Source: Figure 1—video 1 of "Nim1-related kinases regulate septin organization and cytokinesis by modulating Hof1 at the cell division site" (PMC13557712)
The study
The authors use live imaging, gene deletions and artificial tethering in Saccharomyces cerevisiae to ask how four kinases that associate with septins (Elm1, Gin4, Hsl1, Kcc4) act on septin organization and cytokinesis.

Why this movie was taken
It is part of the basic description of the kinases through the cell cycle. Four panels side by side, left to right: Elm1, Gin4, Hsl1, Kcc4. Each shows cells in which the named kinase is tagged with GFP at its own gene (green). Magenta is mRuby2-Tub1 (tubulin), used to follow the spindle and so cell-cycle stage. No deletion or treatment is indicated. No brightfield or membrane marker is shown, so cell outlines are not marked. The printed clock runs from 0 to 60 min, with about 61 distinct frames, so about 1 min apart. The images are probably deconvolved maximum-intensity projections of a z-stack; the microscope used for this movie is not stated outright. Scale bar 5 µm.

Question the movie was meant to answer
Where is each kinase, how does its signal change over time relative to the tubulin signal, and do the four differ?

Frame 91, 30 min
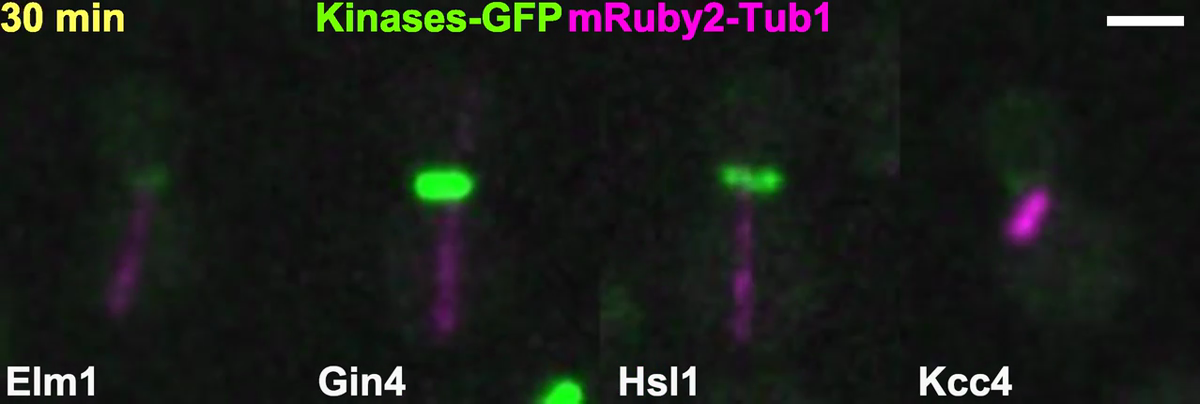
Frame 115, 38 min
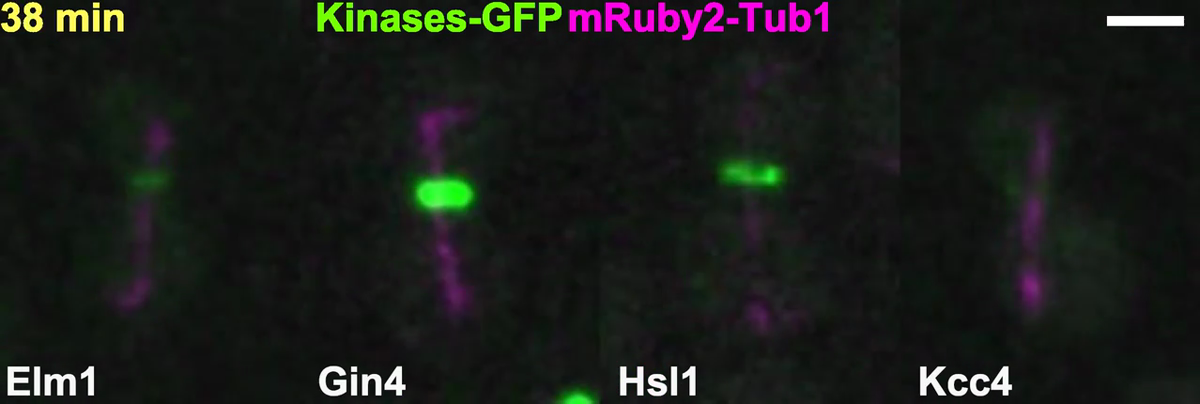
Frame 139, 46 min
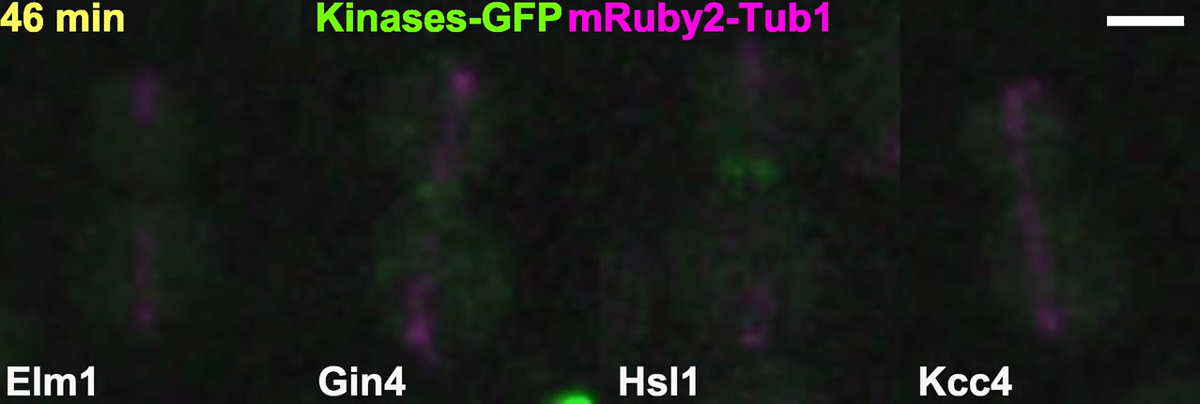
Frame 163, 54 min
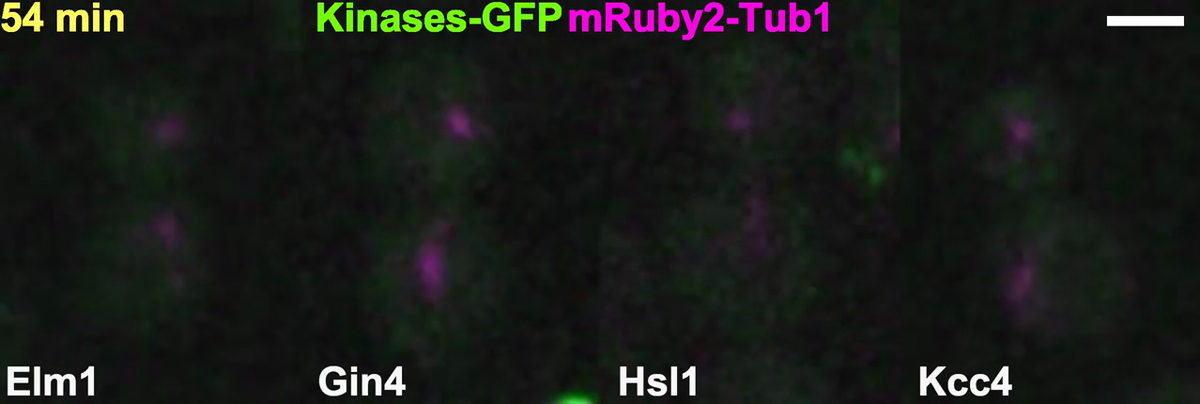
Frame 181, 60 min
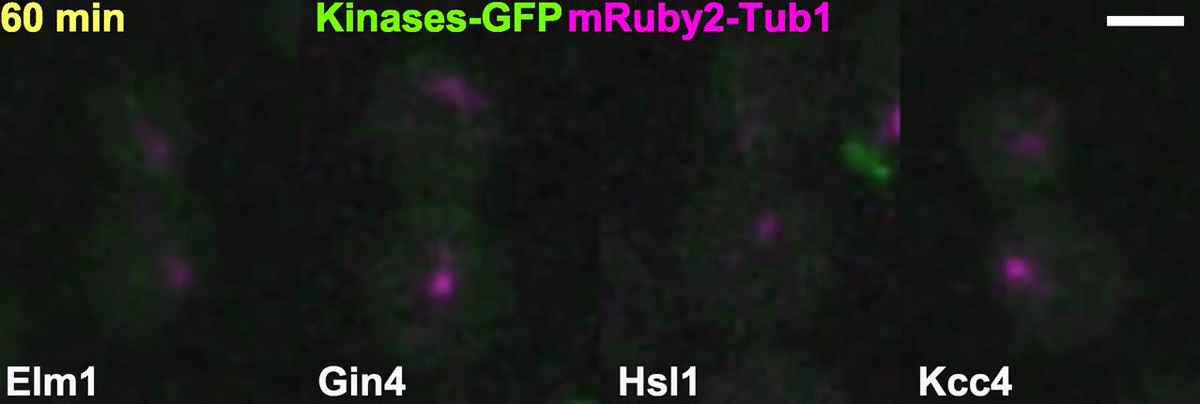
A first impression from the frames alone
Gin4 collar collapses within about two minutes while the spindle still spans the neck, and haze appears in both cells. Frames: a saturated Gin4 band at 44 min is only a trace at 46 min. Diffuse signal rises in mother and bud, and tubulin still links the poles at 47-48 min before breaking down by about 50 min. Inference: this looks like a switch-like release from the collar rather than slow turnover, triggered before spindle disassembly. Established: septins remodel and phosphatases act near mitotic exit, but neither is marked here. Saturation may hide an earlier decline.

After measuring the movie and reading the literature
Gin4 leaves the yeast neck before spindle break
In one dividing yeast cell the kinase Gin4 leaves the mother-bud neck over about three minutes, a few minutes before the spindle breaks, while a lasting faint haze appears in both cell bodies; the loss and its timing are already published.

Budding yeast must clear the septin collar from the middle of the neck before the two cells can be cut apart. Gin4 is one of the kinases on that collar. The first reader saw the Gin4 band vanish within about two minutes while the spindle still crossed the neck, and a haze fill both cells.

What cannot be tested comes first. This movie has one measurable Gin4 cell, no septin or myosin marker, no mutant and no unsaturated data. No figure of the paper could be opened.

In that one cell, the observation holds. The clipped collar is steady to 42 min and then falls to 0.87, 0.72, 0.32 and 0.03 of plateau at 43, 44, 45 and 46 min. The loss takes about three minutes. The unsaturated rim of the band keeps its area through 42 min, so a large hidden decline beforehand is unlikely. The haze rises as the mirror image of the collar by about 5 grey levels, the largest step in that cell's record, and then stays flat for 13 minutes; the other three kinase cells step by 0.0 to 0.9. Tubulin still spans the neck faintly at 47-48 min, barely at 46, and is gone by 50. Gin4 leaves about 3-4 min before spindle break.

The interpretation is only partly supported. Movement of at least part of Gin4 into the cytoplasm fits best. However, the visible total falls about 37%. That may be degradation, or the undercounting of a diffuse pool in what are probably maximum projections. 'Switch-like' is not shown, and order relative to the spindle is not cause.

The central event is in the source paper. It says all four kinases leave just before or during the septin hourglass to double-ring transition, citing this movie, and its legends describe plots of Gin4-GFP against septin splitting (n = 26) and against spindle break (n = 29). PMC12591035 gives the same timing and reports Gin4 staying at the neck in cdc15-2, when the mitotic exit network is blocked. The primary 2024 report could not be opened.

Only the haze is unmentioned in the text searched. A protein leaving a scaffold is expected to turn up in the cytoplasm, and this movie cannot give the whole-cell total that would make it informative. Repetition is untested: 0 of 2 opened movies carry Gin4-GFP, and a second Gin4 cell is cropped. The finding is real, ordinary and mostly already reported.

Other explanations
1) Degradation as the main cause (about 8%). For: visible total falls about 37%. Against: haze mirrors the loss and then stays flat for 13 min. Partial degradation is not excluded. 2) Display or processing artefact: rescaling, focus, deconvolution halo, compression (about 4%). Against: flat background, rise in far zones, red and blue in the cell body unchanged, no matching step in the other three panels, edge collar still bright. 3) Slow decline hidden by clipping (about 10%, overlaps with the best explanation). Against: unsaturated rim steady to k42. Not fully testable without raw data. 4) Photobleaching: unlikely, since the collar is stable for 42 min and then lost in 3. 5) General rise of autofluorescence or cell thickness at division (about 2%). Against: Elm1, Hsl1 and Kcc4 cells, 3 of 3, show steps of 0.0-0.9 against 5.2 for Gin4.
Contrast found on the way: the haze gained per 100,000 grey of collar lost is 1.41 for Gin4, 0.35 for Hsl1 and 4.07 for Elm1. This does not establish different fates: one cell each, Elm1's rise is close to its noise, Gin4 is clipped, and panel scaling is unknown.

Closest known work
Nearest opened: PMC13557712 (source), same loss timing, plotted for n = 26 and n = 29 by its legends; the haze is not mentioned in the text searched. PMC12591035 (opened, passages): Elm1 and Gin4 dissociate just before or during the MEN-triggered transition, Gin4 stays at the neck in cdc15-2; focus is Bni5. PMC10913813, Marquardt 2024 (tried, not in the open collection): cited as the primary report of the timing, known only through citations. PMC6193047 (opened, passages): MEN and Cdc14 drive septin splitting, Gin4 a candidate Cdc14 target. PMC6857435 (opened, passages): Gin4 among substrates most affected by loss of PP2A-Rts1 at mitotic exit. PMC8656427 (opened, passages): review; Gin4 depends on septins for its neck localization. Left as new: only the lasting haze in both cell bodies, in one cell.

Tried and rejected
Mass balance of collar loss against haze gain: computed, came out about 37% short, not decisive on clipped, probably maximum-projected frames. Haze gained per collar lost across kinases: one cell each, scaling unknown, not used. Second event in the edge cell: cropped. Other movies for a repeat: no Gin4 tag. APC/Cdh1 degradation of Gin4: one search returned no paper naming Gin4 in the titles and openings shown.

